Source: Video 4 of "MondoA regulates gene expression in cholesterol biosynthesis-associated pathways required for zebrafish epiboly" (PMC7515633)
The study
The authors examine what the glucose-sensing transcription factor MondoA does in early zebrafish development, using morpholino knockdown and mutants. The stages filmed include epiboly, when the cap of cells (blastoderm) on top of the yolk cell spreads to engulf it.

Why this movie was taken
It is part of a comparison of cell number and cell distribution in knockdown and control embryos. Embryos carry Tg(h2afva:h2afva-GFP), which labels nuclei, and were imaged live by light sheet microscopy (DSLM). The movie is not raw fluorescence: it plots computer-detected nuclei positions, projected on x and y. Left: embryo injected with a 5-base mismatch control morpholino (mondoa-mis). Right: embryo injected with the mondoa morpholino (mondoa-mo). Colour is local density (nuclei within a 40 µm radius), blue low to red high; bar marked 11 to 110. Animal pole on top. Printed clock: 3.96 to 13.29 h at 26 °C (also labelled 3.30 to 11.08 hpf). Scale bar 100 µm.

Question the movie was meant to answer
How are nuclei distributed over each embryo, and how densely packed, over time with and without mondoa knockdown?

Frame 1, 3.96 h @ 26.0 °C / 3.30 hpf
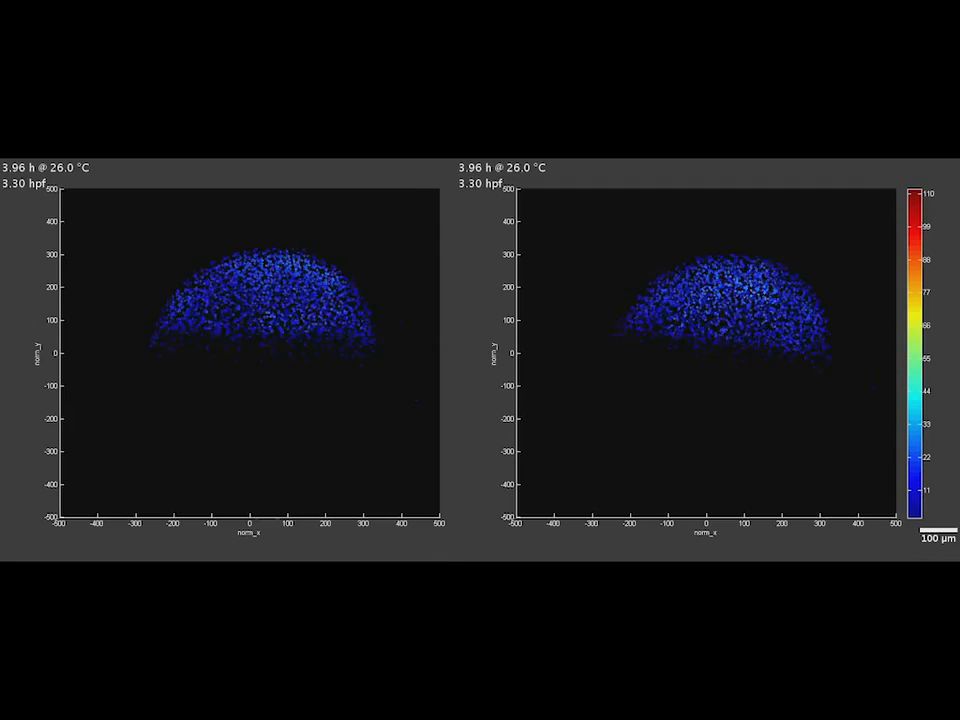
The zebrafish blastula is a mound of cells sitting at the animal pole of one large yolk cell. It has three parts: a thin enveloping layer, the deep cells that will form the embryo, and the yolk syncytial layer, whose nuclei lie in the yolk cytoplasm beneath and around the blastoderm margin. During epiboly, known from other work, deep cells intercalate radially and thin the cap, while the yolk syncytial layer, with its microtubules and contractile actomyosin, draws the margin toward the vegetal pole. Gastrulation movements then gather cells into the embryonic axis. MondoA senses glucose-derived metabolites and regulates transcription; the experiment asks whether losing it alters how many nuclei there are or how they spread and pack.

At 3.30 hpf, just after the usual time of the midblastula transition, both embryos are still before epiboly. H2A-GFP-marked nuclei form a dome over the animal half, and the yolk below is almost empty of them. Packing is loose, mostly about 10 to 20 neighbours within 40 µm, slightly denser inside the cap than at its edge. The sparse nuclei along the margin may include yolk syncytial nuclei, but this label cannot distinguish them. Knockdown and control look closely alike, so no clear distribution defect is visible yet.

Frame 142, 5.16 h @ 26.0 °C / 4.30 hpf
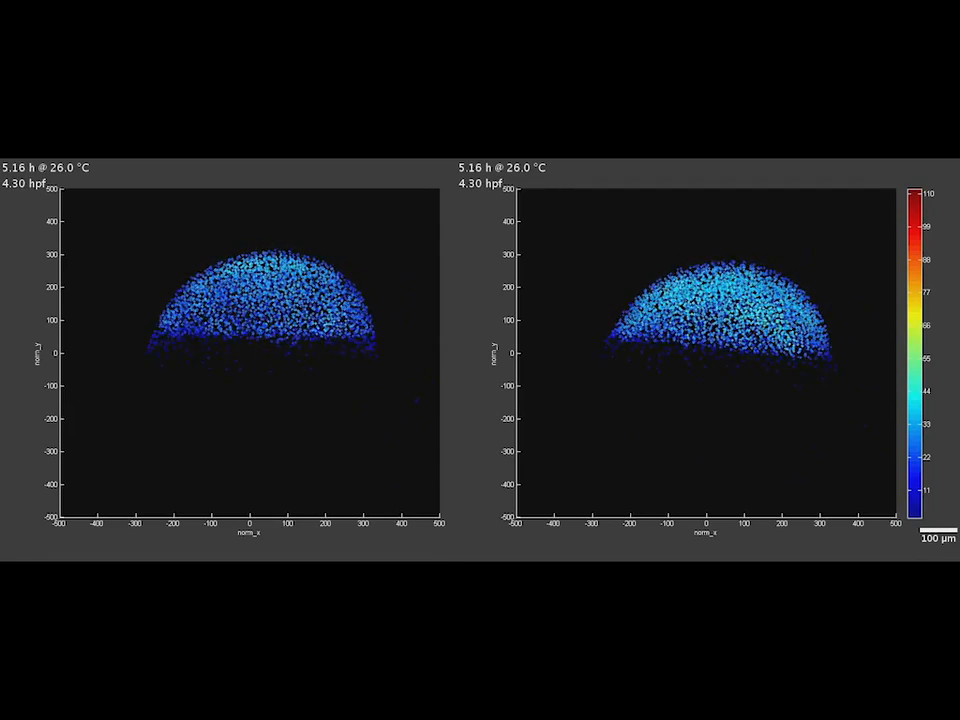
The deep cells are dividing without growing, so the blastoderm packs more and smaller cells into nearly the same space. Local density rises from about 10–20 to mostly 20–27 neighbours in the control and 25–33 in the knockdown while the cap's width and margin move little, which points to proliferation rather than spreading. That is roughly one doubling or a little less, plausible for the longer, less synchronous cell cycles known after the midblastula transition. Some of the rise could come from better nuclear detection.

The margin has hardly advanced, although 4.30 hpf is when doming normally starts. The yolk's bulging into the blastoderm would be hidden in this projection. Sparse nuclei now lie on the yolk beyond a sharper blastoderm edge, making a yolk syncytial identity more likely.

Knockdown cells do not stop multiplying. By the end they look denser than control through much of the cap, mostly a late change. Their dome is also lower, so tighter packing need not mean more cells; small differences in embryo stage or size could explain it.

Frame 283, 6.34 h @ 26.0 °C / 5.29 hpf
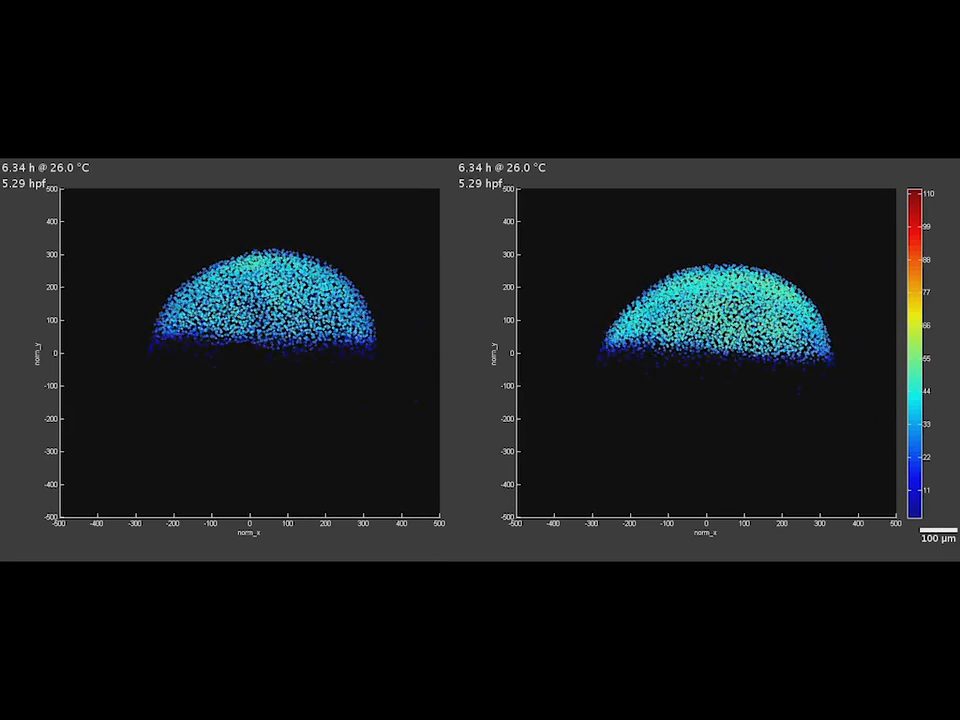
The deep cells keep multiplying, but the blastoderm now gains density more slowly. Most neighbour counts rise from about 20–27 to 29–37 in the control and from 25–33 to 35–44 in the knockdown, well short of another doubling. Lengthening cell cycles would explain this, though early thinning of the cap could also lower the count.

Deep-cell epiboly has barely begun: both margins creep only about 15–20 µm vegetally, and the knockdown's cap becomes slightly lower and wider. Doming and radial intercalation may be under way, but this projection hides them.

The nuclei scattered on the control yolk thin out, leaving mostly a low-density band along the margin. Yolk syncytial nuclei are known to crowd there around epiboly onset, though lost detection could look similar.

Knockdown cells lead in density throughout, and the control now resembles the knockdown roughly half an hour earlier. A staging offset or the flatter dome could produce that, so it does not establish a MondoA effect on proliferation.

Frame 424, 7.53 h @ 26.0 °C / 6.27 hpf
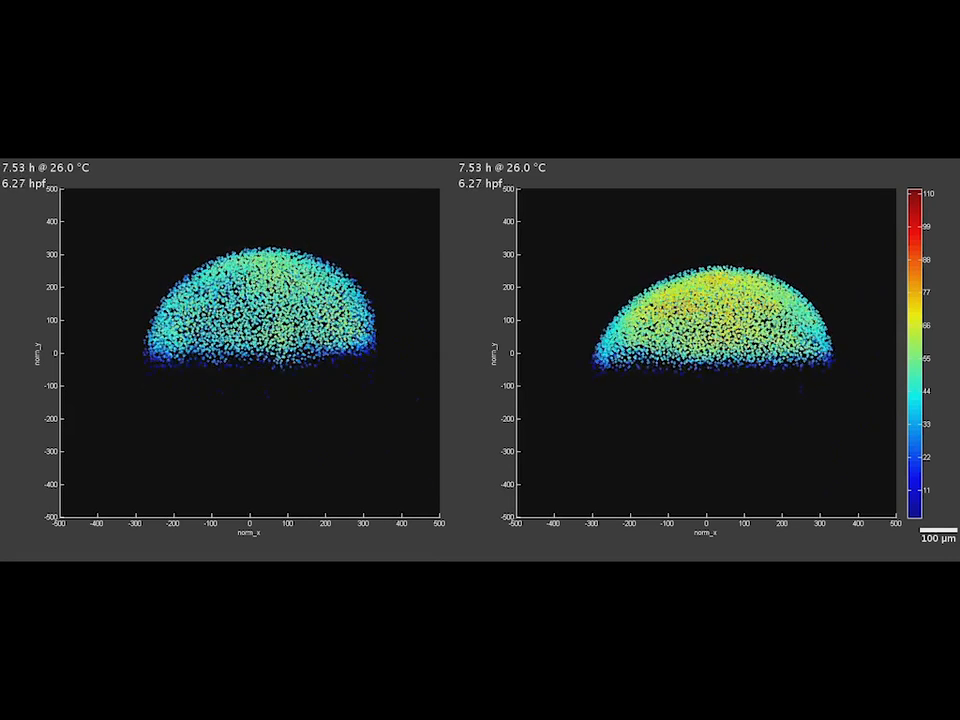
The deep cells are now combining proliferation with epiboly: the blastoderm covers more yolk yet becomes denser. Spreading alone would dilute nuclei, so continued division is the likeliest source, although better detection or local cell crowding could add to the rise. Most control counts climb from 29–37 to about 38–48, and knockdown counts from 35–44 to about 48–61.

The control margin advances roughly 50 µm and the knockdown's about 30 µm, reaching similar levels near the cap's widest part. The deep cells then cover slightly more than half of each embryo (about 51% in control, 54% in knockdown in the companion angular plot), so both are near half epiboly. A thin band of sparse nuclei still leads the control deep cells, with a few farther out on the yolk.

Knockdown cells pack most tightly toward the animal pole, whereas control cells also form modestly dense patches closer to the margin. Those could be early germ-ring gathering, but involution and a shield cannot be seen. Because coverage nearly matches while densities differ, a simple staging offset explains the difference less well. Embryo size remains possible, and so does cap thickness: if neighbours are counted in depth, a thicker cap scores higher even with the same spacing.

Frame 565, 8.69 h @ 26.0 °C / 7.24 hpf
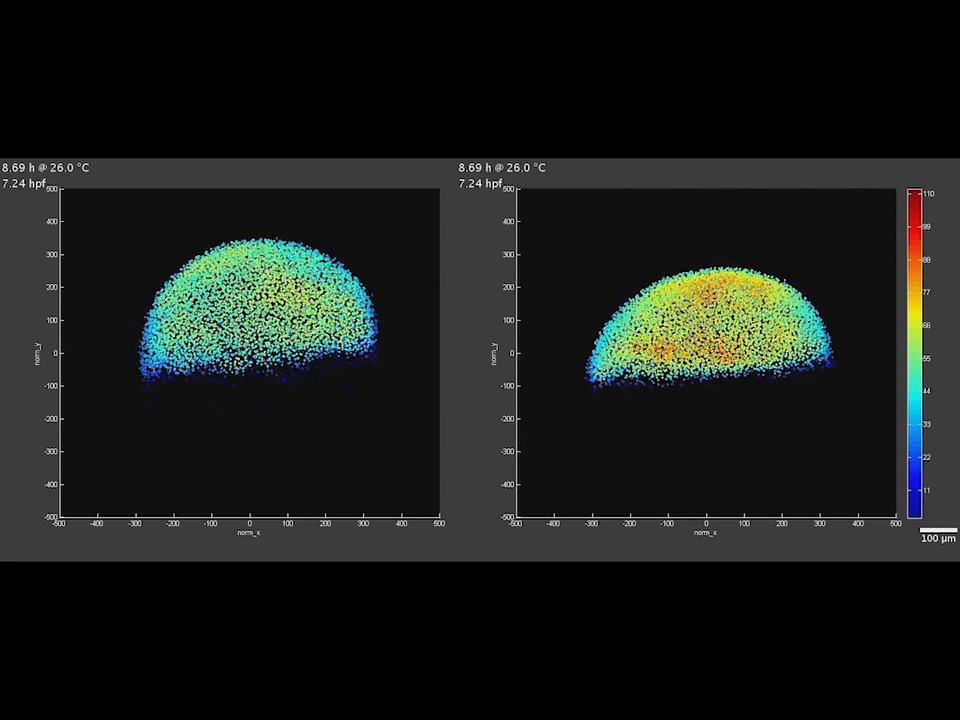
The deep cells probably enter gastrulation here, gathering locally while epiboly proceeds slowly. The control margin almost pauses until about 7 hpf, then descends about 50 µm on one flank and not at all on the other. The knockdown margin keeps moving throughout, by about 10–50 µm and again mostly on that flank, so at this stage it is not behind: its deep cells cover about 59% of the embryo against 54–55% in control. The control's pause resembles the known slowing of epiboly as the germ ring and shield form, although embryo tilt may exaggerate the slant.

Knockdown cells develop a second dense zone just above the margin, of about 70–80 neighbours, alongside their packed animal pole. Involution that stacks hypoblast beneath epiblast, plus dorsal convergence, could produce it, but cell paths and layers cannot be seen. Its appearance suggests that the earlier lack of marginal patches in the knockdown was partly a matter of timing.

Most control cells have about 45–55 neighbours, and their densest area, near 60–65, first near the margin, ends up farther toward the animal pole. Mesendoderm migrating animalward is one possible cause; embryo rotation is another. The control dome grows taller while the knockdown's height stays fixed, so higher knockdown density still does not establish more cells.

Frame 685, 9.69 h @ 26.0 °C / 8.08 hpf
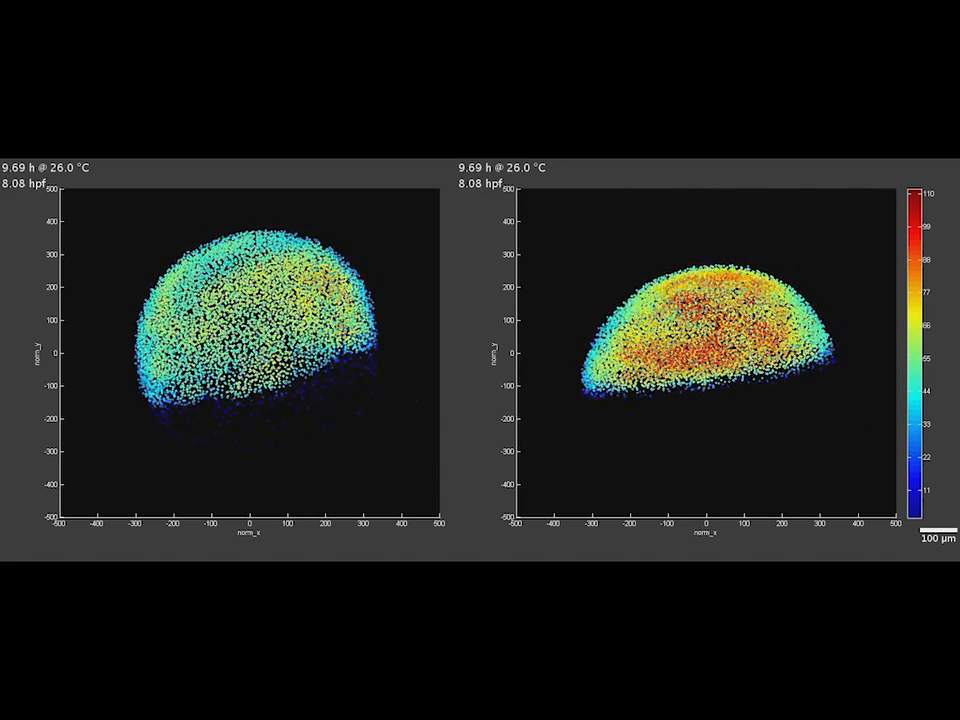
Epiboly is now separating the two embryos: control deep cells resume spreading over the yolk, while knockdown cells mostly pack tighter. After about 7.5 hpf the control margin speeds up, advancing roughly 70–80 µm along most of its length but hardly at all on one side. That asymmetry could reflect uneven epiboly or embryo tilt. The knockdown margin gains only about 10–30 µm, so the control catches up and both now cover about 62%.

Control density barely changes, at about 47–57 neighbours with a patch near 65–70 on the less-advanced side, probably because spreading offsets division. Most knockdown cells reach roughly 60–79, with peaks near 90, and their animal and marginal dense zones begin to merge. Continued division in a cap that barely expands, or a cap that stays thick, would explain this without requiring more cells.

Sparse nuclei extend far onto the control yolk, ahead of its deep cells, but few do so in the knockdown. Raw fluorescence of the same embryos shows the same contrast, so poor detection is not the reason. Yolk syncytial and enveloping-layer nuclei are known to lead there. Their scarcity could mean that these layers start late after MondoA loss, but it does not show which layer lags.

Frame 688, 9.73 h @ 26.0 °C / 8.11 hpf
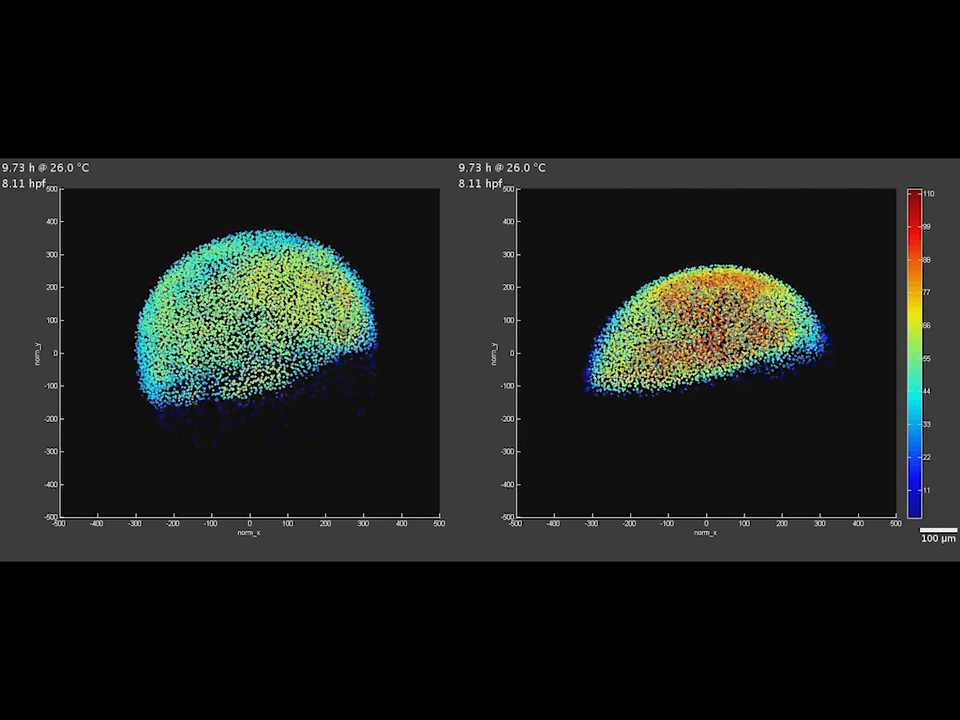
The deep cells probably did almost nothing new in these roughly two and a half minutes. Zebrafish gastrula cells typically crawl only a micrometre or two per minute, and neither embryo's height or overall margin position changes appreciably. The control's packing stays the same, at about 46–58 neighbours with its dense patch still near 65.

Even so, the knockdown's density pattern rearranges in the last minute or so. Its separate animal and marginal dense zones give way to a dense region through the middle of the cap, while nuclei along both flanks drop from about 33–55 neighbours to 11–33. Division or convergence could not move so many cells so quickly, and raw fluorescence of the same embryo shows no such change, so missed nuclei in this one time point are the likely cause.

The extra low-count nuclei along one side of the knockdown margin belong to the same drop: they lie where dense deep cells stood a minute before. They are therefore not evidence of yolk syncytial or enveloping-layer nuclei moving ahead, and small dense patches should not be read as fixed tissue domains.

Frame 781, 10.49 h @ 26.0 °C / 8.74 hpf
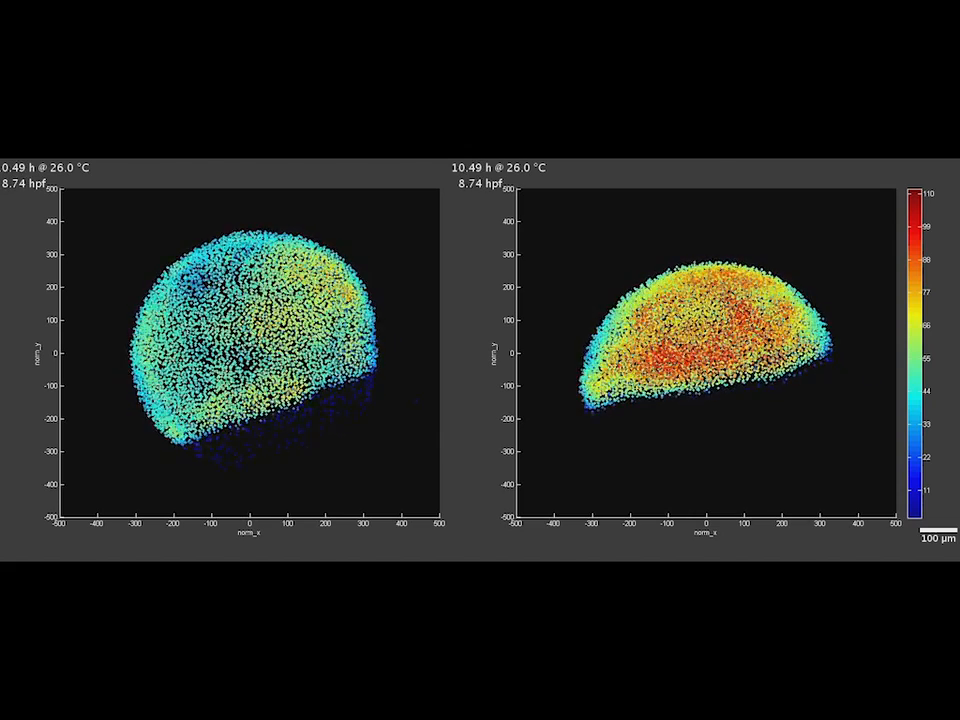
Control deep cells are now in sustained epiboly, while knockdown cells remain crowded in a cap that advances mainly on one side. The control margin moves steadily about 80–120 µm over 45 minutes, and its lagging side now also passes the embryo's widest level; coverage rises from about 62% to 76%. The knockdown gains perhaps 40 µm on one flank and little elsewhere, reaching about 64%.

Control density falls over much of the cap, to about 30–40 neighbours in one patch near the animal pole, so spreading probably now outpaces division there. Cells stay denser, about 60–65, on the less-advanced side and near the margin. Dorsal convergence could produce this, but embryo orientation is unknown. Most knockdown cells hold roughly 61–80 neighbours, with peaks near 90, consistent with continued crowding in a cap that has not spread and thinned.

The knockdown's sparse flanks refill within a minute or so, as expected of a detection fault. Few nuclei then lead its margin, and raw fluorescence agrees. Either the yolk syncytial and enveloping layers have not yet pulled ahead, or they advance no faster than the deep cells. In control, deep cells narrow the gap to the leading sparse nuclei.

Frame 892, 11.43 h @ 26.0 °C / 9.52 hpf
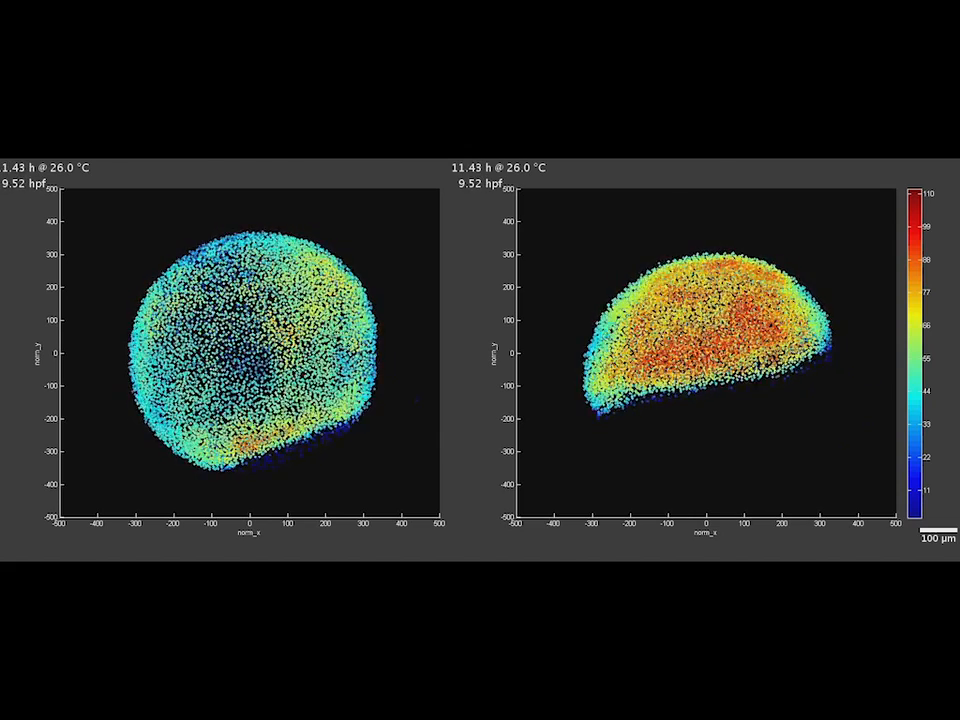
Control deep cells are closing over the vegetal yolk, while knockdown cells have nearly stalled a little beyond the embryo's widest level. The control margin advances steadily, about 70 µm on its leading side and 130 µm on the lagging one, so its slant lessens; coverage rises from about 76% to 93%. Past the equator its ring must shrink, which probably helps crowd the marginal cells to about 65–75 neighbours. Deep cells also narrow the gap to the sparse leading nuclei.

Behind the margin, control cells thin to about 30–45 neighbours beside a persistently denser zone. Spreading plus convergence toward a dorsal axis could do this, but the axis cannot be identified here.

The knockdown margin gains only about 20 µm on one flank and slips back slightly on the other, so coverage stays at 64%, while its animal pole rises about 30 µm and most counts stay near 62–81. Division in a confined cap could push it outward; drift or tilt could also contribute. A simple delay fits poorly, because control cells had only about 47–57 neighbours when they covered as much. Gastrulation movements need not be blocked too: in a companion track from a morphant, a margin cell turns inward and migrates animalward during this period. Deep-cell epiboly is the movement that fails, though the motor at fault is unseen.

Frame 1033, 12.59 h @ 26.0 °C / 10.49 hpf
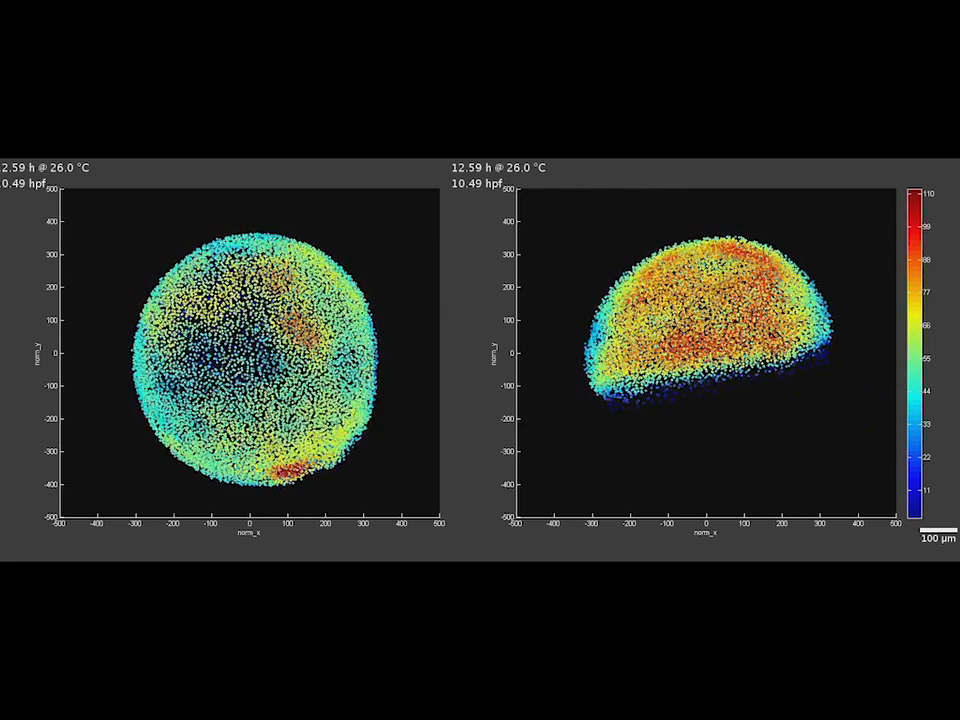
Control deep cells nearly complete epiboly, while the knockdown cap stops advancing and stretches animalward. The lagging control margin rounds off the vegetal outline over the first 45 minutes or so, and the sparse nuclei ahead of it disappear from view as deep cells catch up. The ring is not yet shut: in the companion angular plot of this embryo, a vegetal opening about 220 µm across at 10 hpf shrinks to roughly 100 µm. A persistent dense patch climbs from about 65–75 to peaks of 95–110 neighbours on one side of that opening. It probably marks margin cells converging as the blastopore closes and the tailbud forms, which matches the stage. Elsewhere, a denser zone of about 70–85 strengthens beside thin tissue of 30–40, consistent with convergence toward the axis.

The knockdown's animal pole rises about 50 µm, but its lower margin recedes only about 20–30 µm and not on both flanks, with little change in width and most counts about 61–80. Drift alone would shift both ends equally, so the cap also lengthens; contraction of the margin, or yolk filling the cap, could do this. A sparse band now shows vegetal to its deep cells. Some of that separation comes from the deep cells receding, but yolk syncytial or enveloping-layer nuclei are clearly present there, and their earlier scarcity does not prove a failed yolk-cell motor.

